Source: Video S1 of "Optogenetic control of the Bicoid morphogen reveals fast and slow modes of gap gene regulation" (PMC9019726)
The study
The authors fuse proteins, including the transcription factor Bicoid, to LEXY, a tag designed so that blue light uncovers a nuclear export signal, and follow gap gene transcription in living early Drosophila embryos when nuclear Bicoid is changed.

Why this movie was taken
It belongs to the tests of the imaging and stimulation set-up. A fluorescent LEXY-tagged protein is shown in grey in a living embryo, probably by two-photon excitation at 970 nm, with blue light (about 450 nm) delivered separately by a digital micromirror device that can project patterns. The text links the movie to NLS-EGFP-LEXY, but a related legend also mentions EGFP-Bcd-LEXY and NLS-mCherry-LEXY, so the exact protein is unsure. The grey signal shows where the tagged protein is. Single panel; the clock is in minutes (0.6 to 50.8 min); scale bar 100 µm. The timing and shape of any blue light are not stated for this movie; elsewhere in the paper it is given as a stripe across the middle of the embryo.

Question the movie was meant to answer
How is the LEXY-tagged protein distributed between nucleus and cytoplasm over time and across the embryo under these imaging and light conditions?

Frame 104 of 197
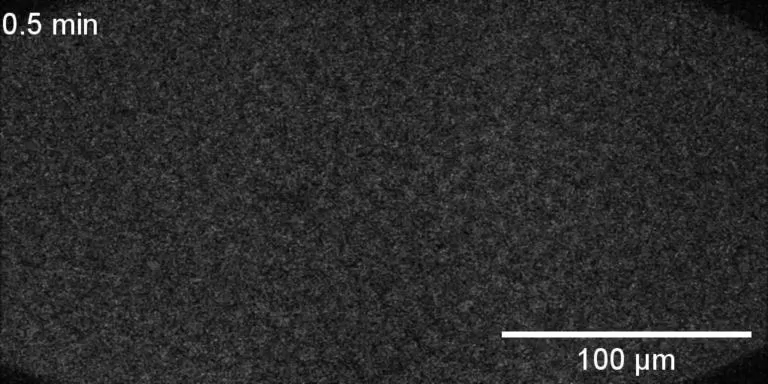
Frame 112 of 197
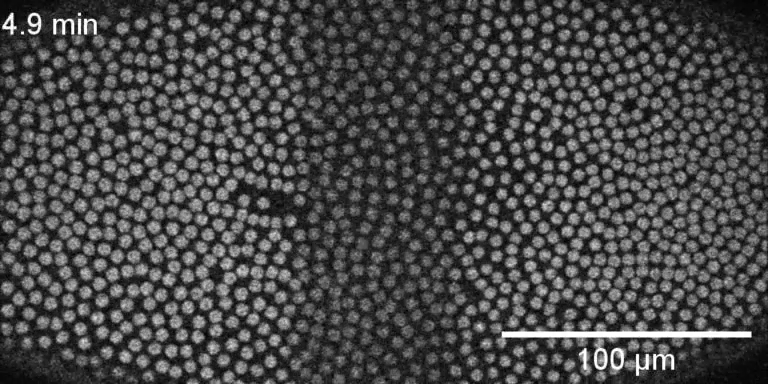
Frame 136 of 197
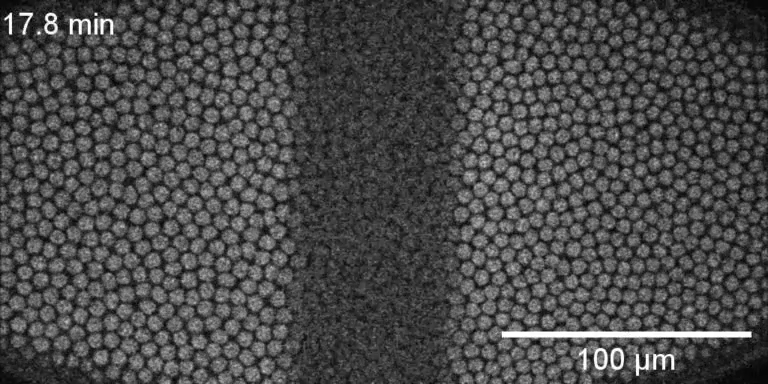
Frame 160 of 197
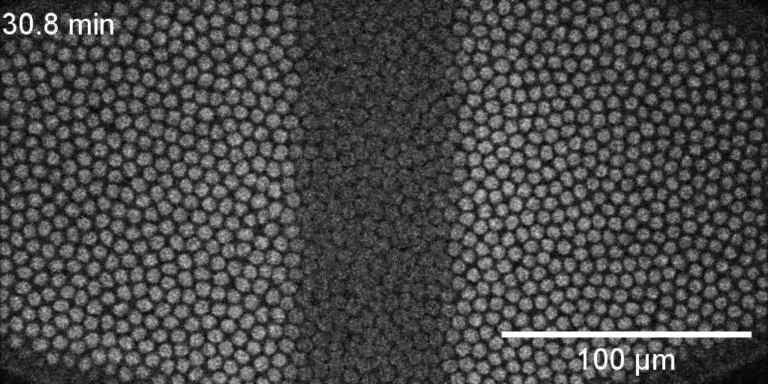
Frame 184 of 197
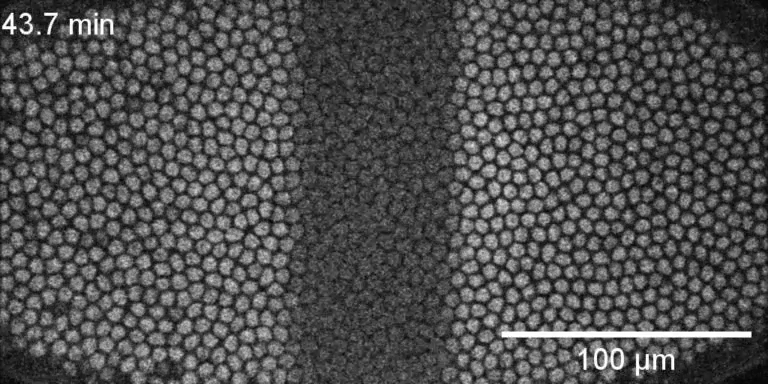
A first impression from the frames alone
Exported Bicoid fusion stays in the stripe beside nuclei that should capture it. Seen: for about 40 min the stripe keeps its roughly 65 µm width, its border holds to about one nuclear row, and its raised cytoplasmic signal does not visibly drain. The unlit nuclei at the edge stay filled. Known: before cellularisation the cortex is a shared cytoplasm, and dark LEXY reverts over minutes, so protein leaving the light should become importable again. Inference: unlit nuclei next to a raised cytoplasmic pool should act as sinks and erode the stripe from its edges. Its persistence suggests slow lateral exchange, confinement to each nucleus's own cytoplasmic territory, early closure by furrows, or constant replacement by new protein. The stripe could therefore measure how connected the cytoplasm is during cycle 14, which the notes do not discuss.

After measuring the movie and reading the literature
Bicoid stripe holds because the light stays on
In one fly embryo a light-made stripe of nuclei emptied of Bicoid keeps its width for 40 minutes, while all 12 tracked nuclei that drifted into the stripe dimmed and all 11 that drifted out refilled, so the border stays with the fixed stripe position, not with a fixed set of nuclei.

What could not be tested comes first. The movie has no light-off step for this embryo, no membrane marker and no full stack. The cause of the stripe's stability, and any figure for cytoplasmic exchange, remain inferences from one lit embryo.

The stripe itself is real. Uniform eGFP-Bcd-LEXY was lit continuously across the middle. Its width stays within 65-67 µm at all 21 times sampled, and its edges mostly span 7-12 µm, one or two nuclear rows, although the left edge broadens near the end. In the imaged plane the stripe's signal relative to its flank slips by several percent in the first minutes and then does not fall. A raised cytoplasmic pool is not demonstrated: gaps between nuclei in the stripe are no brighter than gaps beside it, with the caution that blur lifts the latter.

The stills hid that the nuclei move. The sheet slides leftward by about 16 µm at the right border and 5-7 µm at the left, under borders that hardly move. With checked tracks, 12 of 12 nuclei entering the light dimmed to a median 0.64 of their start, and 11 of 11 leaving it brightened to 1.82. All 26 right-side nuclei that stayed unlit brightened modestly (1.24), as did the 32 at the left (1.18), within the general drift in brightness. The change falls at the border.

The simplest account is that continuous light resets each nucleus, given export in half a minute and import in about one. A simple model keeps a nuclear-dark stripe in all 10 parameter sets tried. Unlit sinks would drain total protein but would not fill lit nuclei, so a lasting border does not measure how connected the cytoplasm is.

The model also counts against a light-only account: except at very low mobility it predicts a continuing loss from the stripe that the image does not show. Slow lateral exchange, inflow of nuclei, new synthesis, or protein outside the plane could each explain this. Published FRAP and FCS work allows slow exchange, but faster mobility with quick LEXY reversion also overlaps the measured edge. A small rise of the flank is confounded by curvature and display steps.

The paper already plots a sharp stripe slightly wider than the light, calls transcription boundaries sharp and stable, and shows held stripes and words. Transcription borders in Videos S2 and S3 persist in five of six embryos, one weakly, which is indirect. What is left is a count of nuclei switching at a held border, as the published kinetics would predict.

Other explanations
1. Slow lateral exchange as an added contributor, about 0.5, untested. For: edge 7-12 µm fits model D up to about 1 (D = 7 gives 14-48 µm); no continuing in-plane fall, while the model total drops from 0.99 to 0.73 at D = 0.3. Against: D = 4 with fast reversion gives 10-18 µm, overlapping the data; light dose, reversion time and z-distribution are unknown.
2. Replacement by incoming nuclei and synthesis, about 0.4 as contributor to the flat signal, partly seen. For: inflow exceeds outflow by about 10 µm against a 66 µm stripe. Synthesis not measured.
3. Closed territories or early furrows as the necessary cause, 0.05-0.1, untested (no membrane marker). Against: full width by frame 115, no later sharpening.
4. Flank capture, 0.3. For: edge/far 1.25-1.27 rising to 1.31-1.35, dark embryo falling from 1.29 to 1.20. Against: one embryo each, dome curvature, uneven brightness steps, mostly present by frame 116.
5. Bleaching inside the stripe, 0.05. Against: 11 of 11 leavers refill; repeated recovery in Fig S3c.
6. Tracking hopping between neighbours, 0.05. Against: forward-backward check, controls and independent flow measurement agree.

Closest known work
Nearest: PMC9019726 (source, opened): same stripe type, sharpness, stability and kinetics. Left as new: only the count of nuclei switching as they cross a held border, which is expected from the published kinetics.
PMC4046929 (opened, passages): Bcd FRAP mobility about tenfold below FCS; no light stripe.
PMC10911119 (opened, passages): eGFP::Bcd FCS in n.c. 12-14, slow and fast modes, slow mode matching FRAP, no substantial change over cycles 12-14; no light stripe.
PMC8387026 (opened, passages): reversible LEXY/iLEXY export in fly embryos; no held stripe found there.
PMC11574349 (opened, passages): Dorsal-LEXY, lit field of view; no lateral exchange test found there.
PMC5511145, PMC4359736 (abstracts only): mitochondria stay with one syncytial cell; furrows and membrane compartments. Neither concerns a soluble nuclear protein.

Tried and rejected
Raised stripe cytoplasm: not above neighbouring gaps; low percentiles and peak picking carry noise and blur bias. Bright flanks as proof of capture: the dark embryo has a similar ratio from its dome shape. Brightness steps as the source of stability: ratios across steps stay flat. S2/S3 as protein controls: MS2 only. Against my reading: left edge broadens late; stripe/edge falls 5-8% early; lit-side control is small, and 2 of 4 consistent right-side stay-lit tracks dim slightly (down to 0.89); model predicts a drain not seen. First script failed on import.

